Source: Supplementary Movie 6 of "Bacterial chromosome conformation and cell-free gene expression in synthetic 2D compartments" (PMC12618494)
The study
The authors trap E. coli cells in flat, semi-open microfluidic compartments, lyse them on the chip so that their chromosomes are left in the compartment, and study the chromosomes' conformation, bound proteins and gene expression outside the cell.

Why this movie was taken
It belongs to the experiments on chromosomes treated with Proteinase K, a non-specific protease, added to the hypotonic lysis buffer. The cells are E. coli MG1655 mukB-HT in a large compartment (1.5 µm high), pre-treated with lysozyme in sucrose buffer before the change to lysis buffer. Magenta: MukB, a bacterial condensin, fused to HaloTag and labelled with a far-red dye before loading. Cyan: HUα-GFP, a nucleoid-associated protein that binds DNA, expressed from a plasmid. Three panels show the same field: left, both colours merged; middle, cyan alone; right, magenta alone. Widefield fluorescence; frames about 5 s apart; the printed clock (h:mm:ss) runs from 0:00:00 to 0:14:50. Scale bar 15 µm.

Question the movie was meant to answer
What happens to the HUα-GFP and MukB signals, in each cell and over time, when the cells are exposed to lysis buffer containing Proteinase K?

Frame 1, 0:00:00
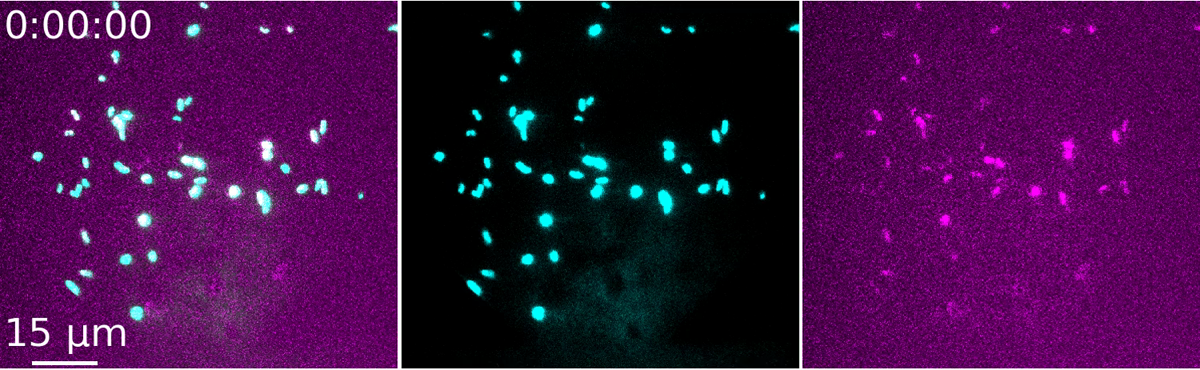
Each E. coli cell here holds its chromosome folded into a nucleoid by DNA-binding proteins, macromolecular crowding and supercoiling. HU, a small, abundant protein, binds DNA with little sequence preference and exchanges rapidly, so HUα-GFP reports both the DNA and the free HU pool. MukB, an SMC-family condensin, is far scarcer and organises long-range loops; its HaloTag dye reports the labelled protein or tagged fragments, not DNA itself.

Lysozyme has weakened the peptidoglycan wall, while sucrose has balanced turgor. Hypotonic buffer should draw in water until the membrane ruptures, letting small proteins out and Proteinase K in. The experiment asks what becomes of HU and MukB once the protease can reach them.

At the start most cells still look intact: HUα-GFP fills compact bodies with sharp limits, so brightly that the display hides any nucleoid detail, and MukB gives a weaker signal in many of the same cells. Some cells remain rods while others have rounded into spheroplast-like bodies, showing that wall loss is uneven and suggesting that they may not burst together. A diffuse, patchy HUα-GFP haze beside the cells, with faint MukB patches, is probably material from cells that have already lysed, perhaps HU on expanded DNA, although out-of-focus light could contribute.

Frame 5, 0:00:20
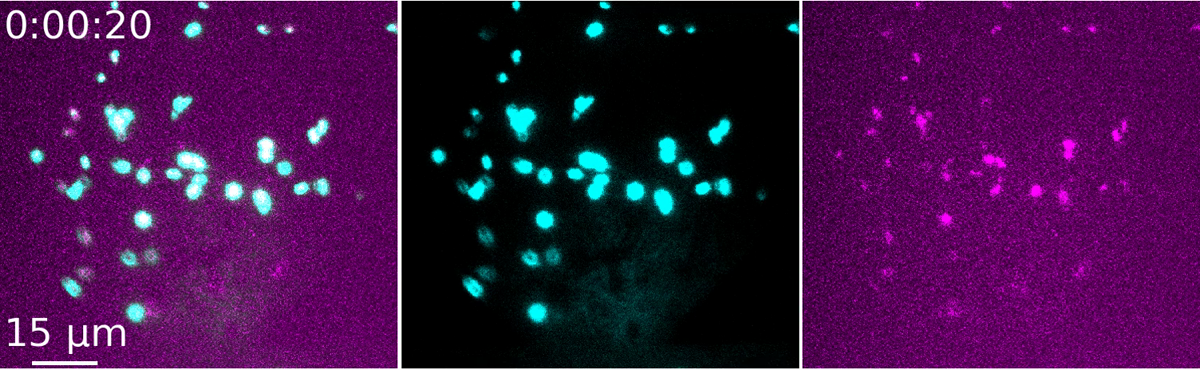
The cells have not visibly opened yet, and neither protein has clearly been lost from any of them. The apparent swelling between 0:00:10 and 0:00:20 is best read as loss of focus: nearly all HUα-GFP bodies widen together to about twice their area, and several small ones on the left become dim with dark centres, the ring that a blurred small object gives. Water entry should instead round cells one by one, according to how far lysozyme has weakened each wall, without hollowing their HU signal.

MukB blurs most at 0:00:15 and is compact again at 0:00:20, when HU is at its broadest. The two colours are probably exposed at slightly different moments, so this mismatch does not mean that the proteins have parted.

The HUα-GFP haze beside the cells, probably HU on chromosomes from cells that lysed earlier, holds its brightness within about 10%, and the MukB patches inside it are unchanged. Exposed chromosomes should lose protein first once Proteinase K arrives, so the protease has probably not reached this compartment in effective amounts. Real hypotonic swelling too small to see through the blur remains possible.

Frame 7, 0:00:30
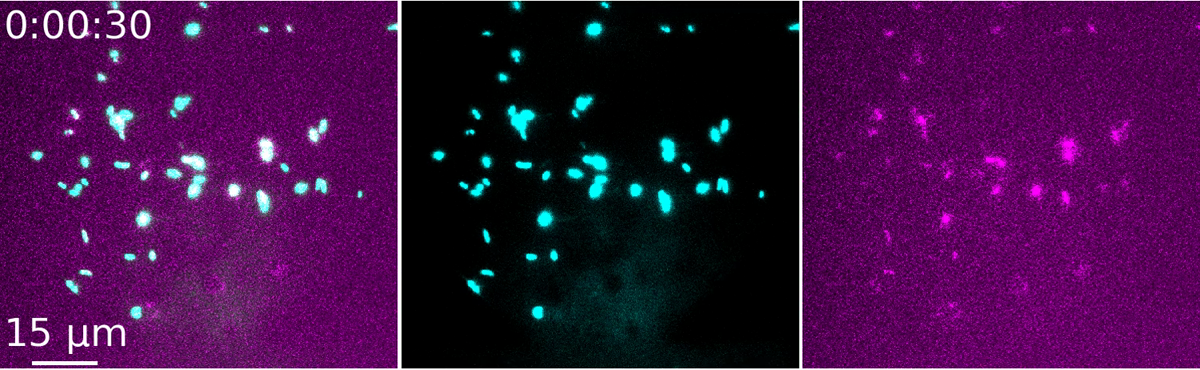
The cells have kept their HU and MukB: by 0:00:30 the HUα-GFP bodies are compact and saturated again, at or slightly below their starting size, including the small ones that looked dim and hollow at 0:00:20. A ruptured envelope could not reseal and refill within 10 s, and new synthesis would be far too slow, so the widening and apparent leakage were loss of focus and not hypotonic swelling. The left side recovers last, as expected if the compartment was briefly tilted or lifted, perhaps by the buffer change.

MukB stays with the same bodies. The bright touching pair right of centre looks a little wider for a frame, but its total MukB signal is not reduced, so there is no good evidence of escape.

Outside the cells, the HUα-GFP haze and its MukB patches also remain at their starting brightness. Both cell-enclosed and already released chromosomes therefore still carry their proteins, and proteolysis is not yet evident. Faint HU wisps beside a few bodies could be residue from earlier lysis, but show no new release.

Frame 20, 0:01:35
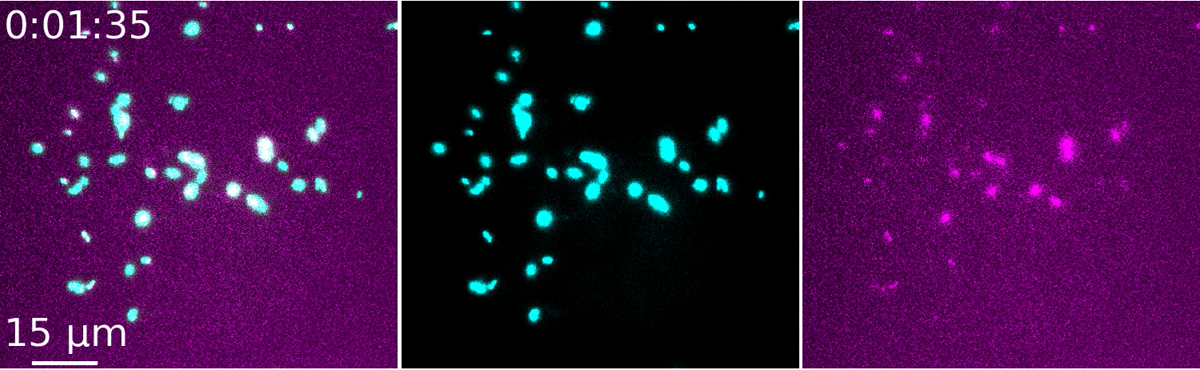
Already released chromosomes are now losing their proteins while cells keep theirs. MukB goes first: its patches within the HUα-GFP haze hold steady until 0:00:45, fall by about half by 0:00:50–0:00:55 and are near background by 0:01:05. HU stays level until 0:01:00, halves by about 0:01:15 and is almost gone by 0:01:35. Released chromosomes thus shed MukB roughly 20 s before HU, and the haze is far from saturation, so the order is not hidden by the display.

Proteinase K arriving from about 0:00:45 would explain this. Large MukB complexes may be freed by a few cuts, whereas HU is small and abundant, and its intact molecules can rebind. Unbinding in lysis buffer alone is less likely for MukB: in this paper's protease-free recording of another cell (Supplementary Movie 2), MukB foci stay on a released chromosome for at least eight minutes. HU might partly unbind and wash out. Signal loss could also mean tagged fragments leaving, and the unlabelled DNA may remain.

Compact bodies stay saturated with HU and keep MukB, so their envelopes probably exclude the protease. Several rods pivot, being loosely held. A brief widening at 0:01:00 is focus; no cell clearly lyses here.

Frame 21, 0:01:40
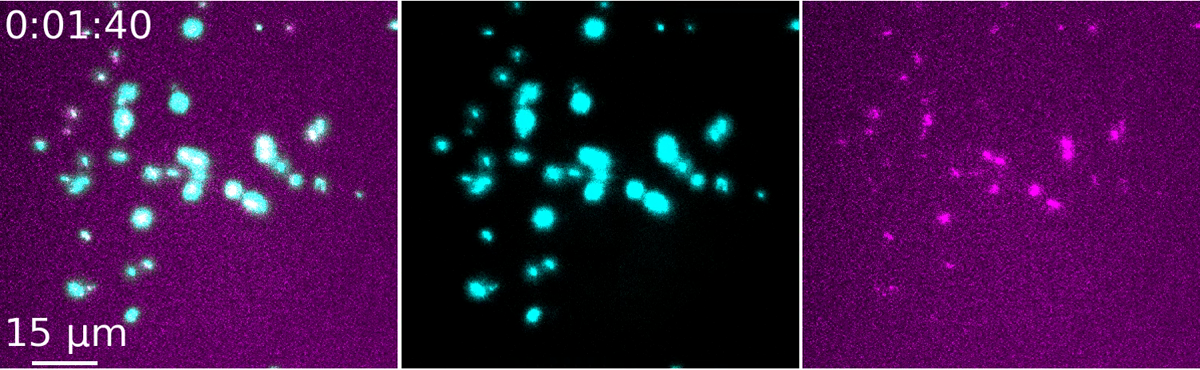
The cells probably have not changed in this 5 s step. Nearly all HUα-GFP bodies widen together, their median area growing by about half, and small neighbours become soft halos, as in the brief losses of focus earlier. Hypotonic swelling would depend on how much wall each cell has lost, so such a simultaneous change across rods and spheroplast-like bodies argues for focus, including in the lobed body that looks more circular.

MukB stays compact while HU spreads, which would seem to separate the proteins. The two colours are not exposed at the same moment, however, and an earlier episode showed them blurring in different frames, so the mismatch is not evidence that HU is leaving the nucleoid or that MukB is retained there.

No extended chromosome or new cloud appears. The bright bodies remain saturated and MukB foci remain within them, which fits closed envelopes that still exclude Proteinase K. The haze outside is now down to less than a tenth of its starting brightness, so whatever removed HU from the released chromosomes has almost finished there without visibly touching the enclosed ones.

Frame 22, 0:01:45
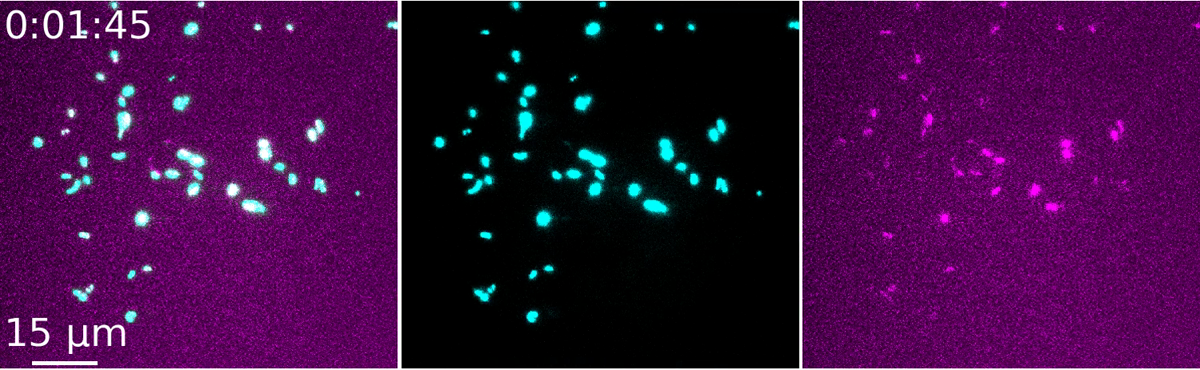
The cells have kept their form and contents: nearly all the HUα-GFP bodies are again compact rods, spheres and two-lobed shapes, and the lobed body that looked circular at 0:01:40 is lobed as before. Membranes and nucleoids would hardly swell and recover in such unison, so this confirms a brief loss of focus, with no separation of HU from MukB.

The population is mixed. Some cells still hold a rod shape, while others are spheres, and one is a rounded body with a narrow tail, probably a spheroplast bulging from a weakened wall. HUα-GFP saturates these bodies and MukB stays within many of them, so their envelopes probably still keep Proteinase K out, even though the released chromosomes outside have now lost almost all visible HU. That contrast makes the envelope the likely barrier.

Very faint HU wisps beside one or two cells, and weak MukB patches among the central group, may be residue from earlier lysis; no fresh burst is evident.

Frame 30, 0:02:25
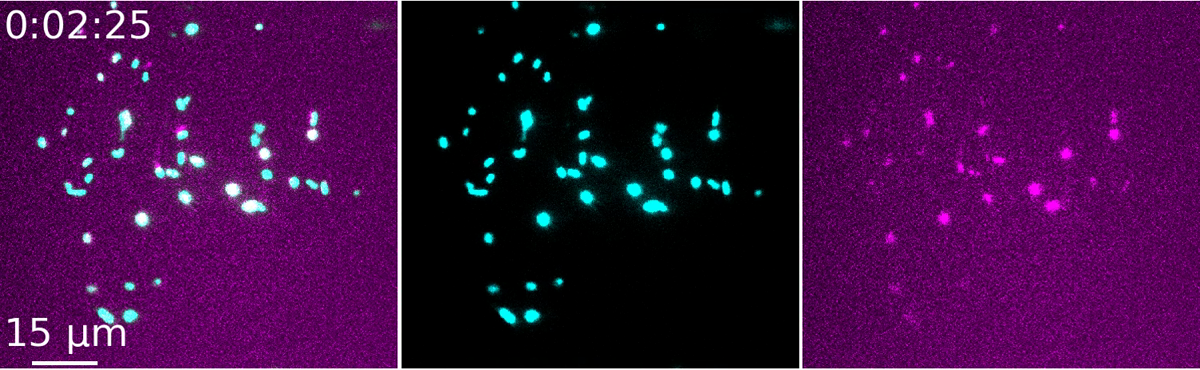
The first enclosed cells are now bursting, one at a time. At 0:02:20 the upper cell of a bright touching pair right of centre opens: its HUα-GFP, compact for the previous 25 s, spreads into a larger two-lobed body, and its strong MukB focus disappears in that same 5 s step. By 0:02:25 the lobes are drawing apart and one has begun to fade. Its partner keeps both proteins, so focus cannot explain the change. The envelope has probably ruptured and let the nucleoid expand with abundant HU still attached, its two lobes perhaps sister nucleoids, while MukB is digested or dispersed.

A second cell, at the far right edge of the field, loses its MukB by 0:02:20 and is replaced 5 s later by a faint, wide HU cloud, so free HU or the whole nucleoid may be escaping. A faint cloud near the top at 0:02:20 cannot be linked to a particular cell.

Several small lower bodies dim at 0:02:25, but many others widen slightly then, so this is probably focus. Until about 0:02:15 most cells only pivot or shift. The cause of the HU loss is not yet separable into leakage and Proteinase K digestion.

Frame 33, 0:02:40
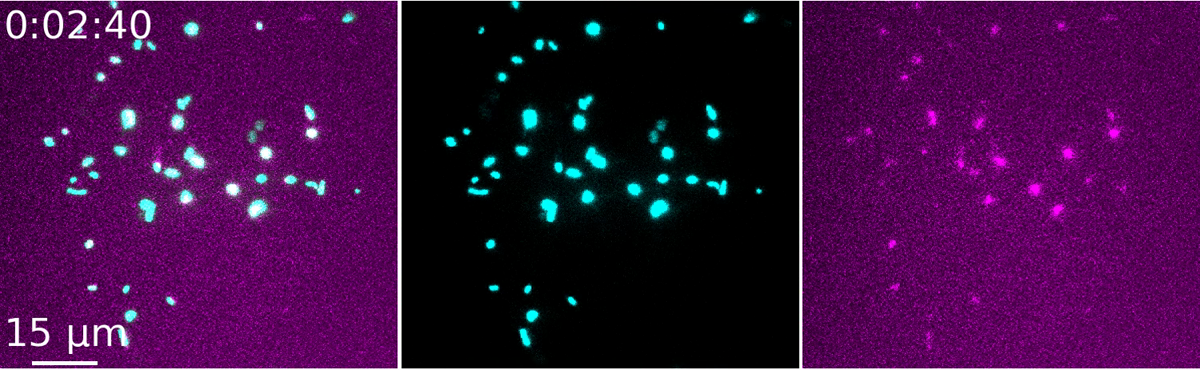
Burst cells now show what follows rupture: the expanded nucleoid loses HU gradually while lying almost still. The two lobes right of centre, both from the cell that opened at 0:02:20, turn grainy and lose nearly half of their HUα-GFP between 0:02:30 and 0:02:40, while the intact cell beside them stays saturated. HU is probably unbinding from the exposed DNA, being cut by Proteinase K, or both; their MukB went at the moment of opening.

A large round cell below centre repeats the sequence. Between 0:02:30 and 0:02:35 its bright MukB focus vanishes in one step while its HUα-GFP grows larger and stays saturated; by 0:02:40 it is lobed, with a faint patch at one side. Rupture with MukB lost first and HU still on a loosening nucleoid fits best, and the remnant stays at that cell's place, so flow has not simply swapped in another body.

The small lower bodies that dimmed at 0:02:25 are compact and bright again, so they had not leaked. Transient faint HU clouds elsewhere are probably drifting lysate. Most cells remain closed.

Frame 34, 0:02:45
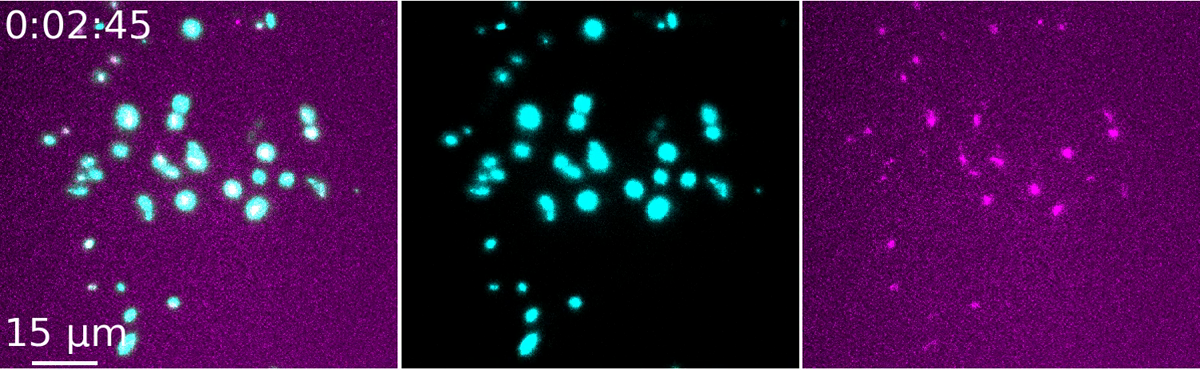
Most cells are probably still closed, and this step shows little new lysis. Nearly all the HUα-GFP bodies widen and round together within 5 s, and small cells at the upper left become dim cores in soft halos, much as in the reversible episode at 0:01:40. Defocus is the simplest reading, although real hypotonic swelling would persist in later frames. MukB stays as compact spots in the same cells, but as before this does not show that the proteins have separated.

The nucleoids already released behave differently from the intact cells. The two lobes right of centre, from the cell that burst at 0:02:20, fade further while their intact neighbour stays saturated, continuing their steady loss of HU; blur may exaggerate this step. The lobed remnant of the round cell that opened at 0:02:35 runs against the general widening: it narrows and its side patch disappears. With no MukB left to see and HU still bright, it is probably an expanded nucleoid settling or contracting within the remains of its envelope as HU begins to unbind or be digested, although rotation could also change its outline.

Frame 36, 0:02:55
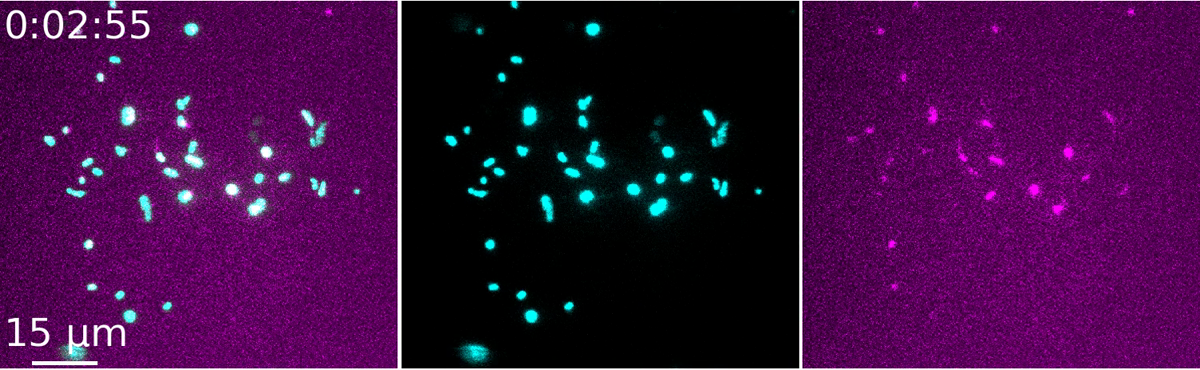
Two more cells burst while most stay closed. At far right, a round cell with a strong MukB focus at 0:02:45 is by 0:02:50 an irregular, grainy HUα-GFP body, and at 0:02:55, back in focus, it has no MukB; the rod touching it keeps both proteins. Its nucleoid has probably spread out of a ruptured envelope with HU still attached.

The cell at the lower edge turns and drifts at 0:02:50, still saturated, then 5 s later is a dimmer, wider, ragged cloud about 10 µm farther along, without its faint MukB streak. Here flow probably carries the opened cell away, whereas the other remnants stay where they burst.

The remaining cells return to compact rods and spheres, so the general widening was defocus. MukB also blurred at 0:02:50, so its compactness beside broad HU at 0:02:45 reflected exposures at different focus.

The rod below centre, now grainy, is the remnant of the cell that opened at 0:02:35. It and the two lobes right of centre keep losing HU in place over tens of seconds. Unbinding and Proteinase K digestion both fit; simple escape of free HU should be over sooner.

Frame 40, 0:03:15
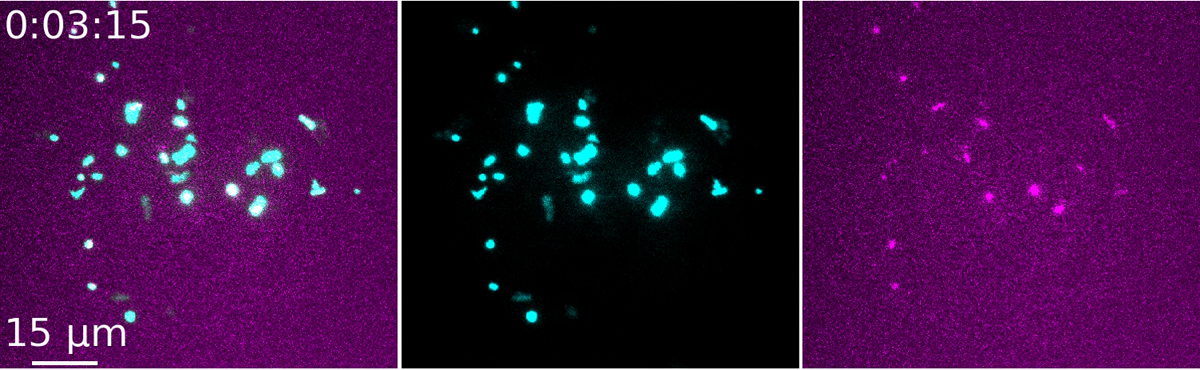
Lysis is now spreading through the group, and each opened cell follows much the same course. The rod-shaped remnant below centre, from the cell that burst at 0:02:35, fades frame by frame with a half-time of roughly 18 s, as does the ragged far-right remnant of 0:02:50, while touching cells stay saturated. Both lost MukB on opening, so this is HU leaving an already expanded nucleoid, not leakage from a cell that is still closed. Smaller cells follow, two in the lower group and one at the left edge, and a bright round cell near the top gives way at 0:03:10 to an elongated cloud that is almost gone 5 s later, probably swept away.

At 0:03:15 a round cell right of centre enlarges and elongates with HUα-GFP still saturated, and its strong MukB focus disappears. A central cell shows the order more plainly: its MukB is gone at 0:03:10 while HU is compact, and its HU enlarges only at 0:03:15. It may have burst between the two colours' exposures.

HU haze rises around both groups, so some HU escapes into the compartment. MukB may have been digested, dispersed or unbound; the frames cannot isolate Proteinase K's part.

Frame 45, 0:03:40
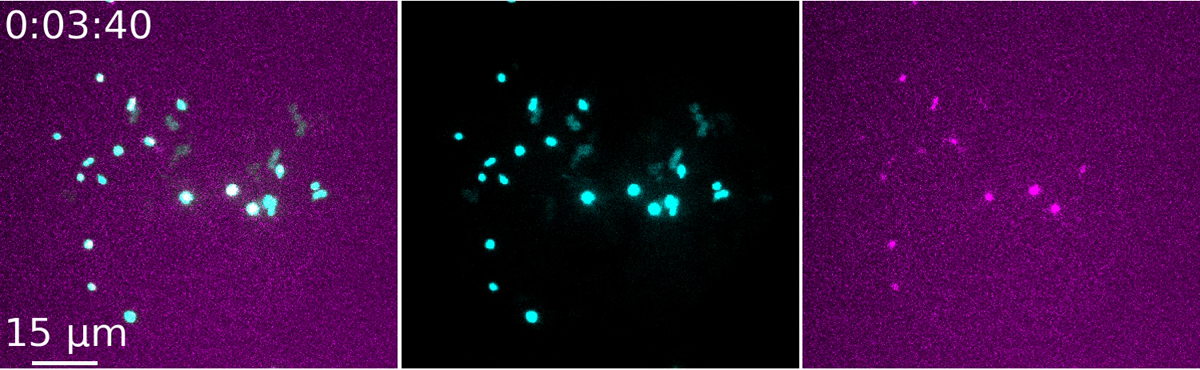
Lysis now sweeps through the centre and right of the group, and each opened cell loses HUα-GFP over about 10–20 s rather than all at once. The enlarged central body and two in the right group fade to grainy, lobed ghosts, while a touching neighbour stays saturated, ruling out a general focus change. The narrow-tailed cell at upper right opens abruptly: saturated at 0:03:30, it is a longer, dim, lobed cloud 5 s later and still fading. Probably the nucleoid loosens on rupture, then sheds HU by unbinding, digestion by Proteinase K, or both. Because DNA is unlabelled, the ghosts may fade while DNA remains.

MukB can disappear first: a cell above centre loses its focus by about 0:03:25, before its HU visibly dims at 0:03:35. Saturation could hide earlier HU loss, however, and scarce MukB falls below detection sooner.

Mostly compact, rounded bodies survive, several with strong MukB foci, suggesting that intact envelopes still exclude the protease.

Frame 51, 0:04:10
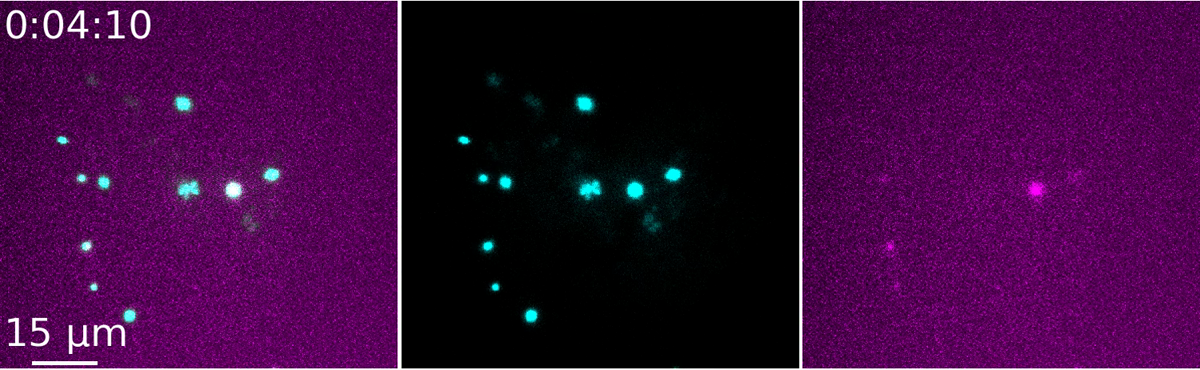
Lysis has now reached about half of the remaining cells, and those with strong MukB foci reveal a repeated order. Two large round cells enlarge at 0:03:50 and 0:04:05 with HUα-GFP still saturated, and each loses its MukB focus in that same 5 s step. A bright upper-left cell does much the same at 0:03:45. HU then breaks into lobed, grainy patches: the first large cell's remnant is faint by 0:04:10, and the second's is just becoming lobed.

Probably the envelope gives way and the nucleoid expands with abundant HU still attached, while MukB disperses, unbinds or is digested. HU then fades largely in place, fitting unbinding plus possible Proteinase K cleavage; the DNA may remain, unseen.

Smaller cells at left and far right become ragged and fade over 10–20 s. The broadening at 0:03:55 is defocus and reverses. Intact neighbours stay saturated, so bursting, rather than protease arrival alone, sets each cell's timing.

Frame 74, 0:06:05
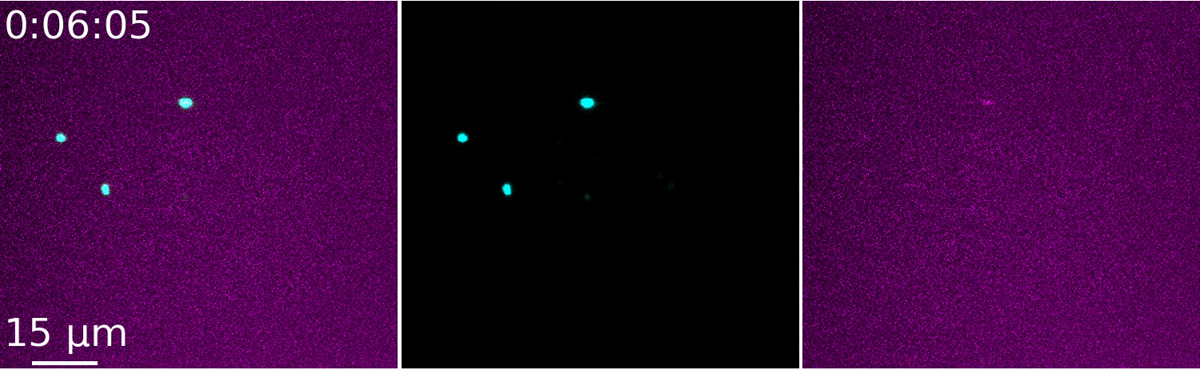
Lysis has now run through nearly all of the population: about ten bright bodies at 0:04:10 are reduced to three. The lobed central remnant is nearly gone by 0:04:30, when the bottom cell is enlarged and two-lobed; 20 s later that cell is only a trace. In the large round cell, MukB is dimmer and more diffuse at 0:04:30 while HUα-GFP is compact and saturated; its HU is a bright, lobed cloud without detectable MukB 5 s later and faint by 0:04:50. The two lower cells follow by 0:05:10, MukB again first.

The right-hand cell takes a slower course. Its MukB fades from about 0:05:15 and is absent in sharp focus at 0:05:40, whereas its HU stays compact and saturated to 0:05:45, then shrinks away by 0:06:05 without an expanded cloud. Bleaching is unlikely, because the upper survivor keeps its MukB streak. Perhaps a small breach admitted Proteinase K before the nucleoid could be released.

Released nucleoids keep visible HU for only tens of seconds, and even the HU haze that rose earlier clears. Digestion fits, although unbinding and washout could contribute; the unlabelled DNA may remain. The three survivors still saturate with HU. The broadening at 0:05:25 is defocus.

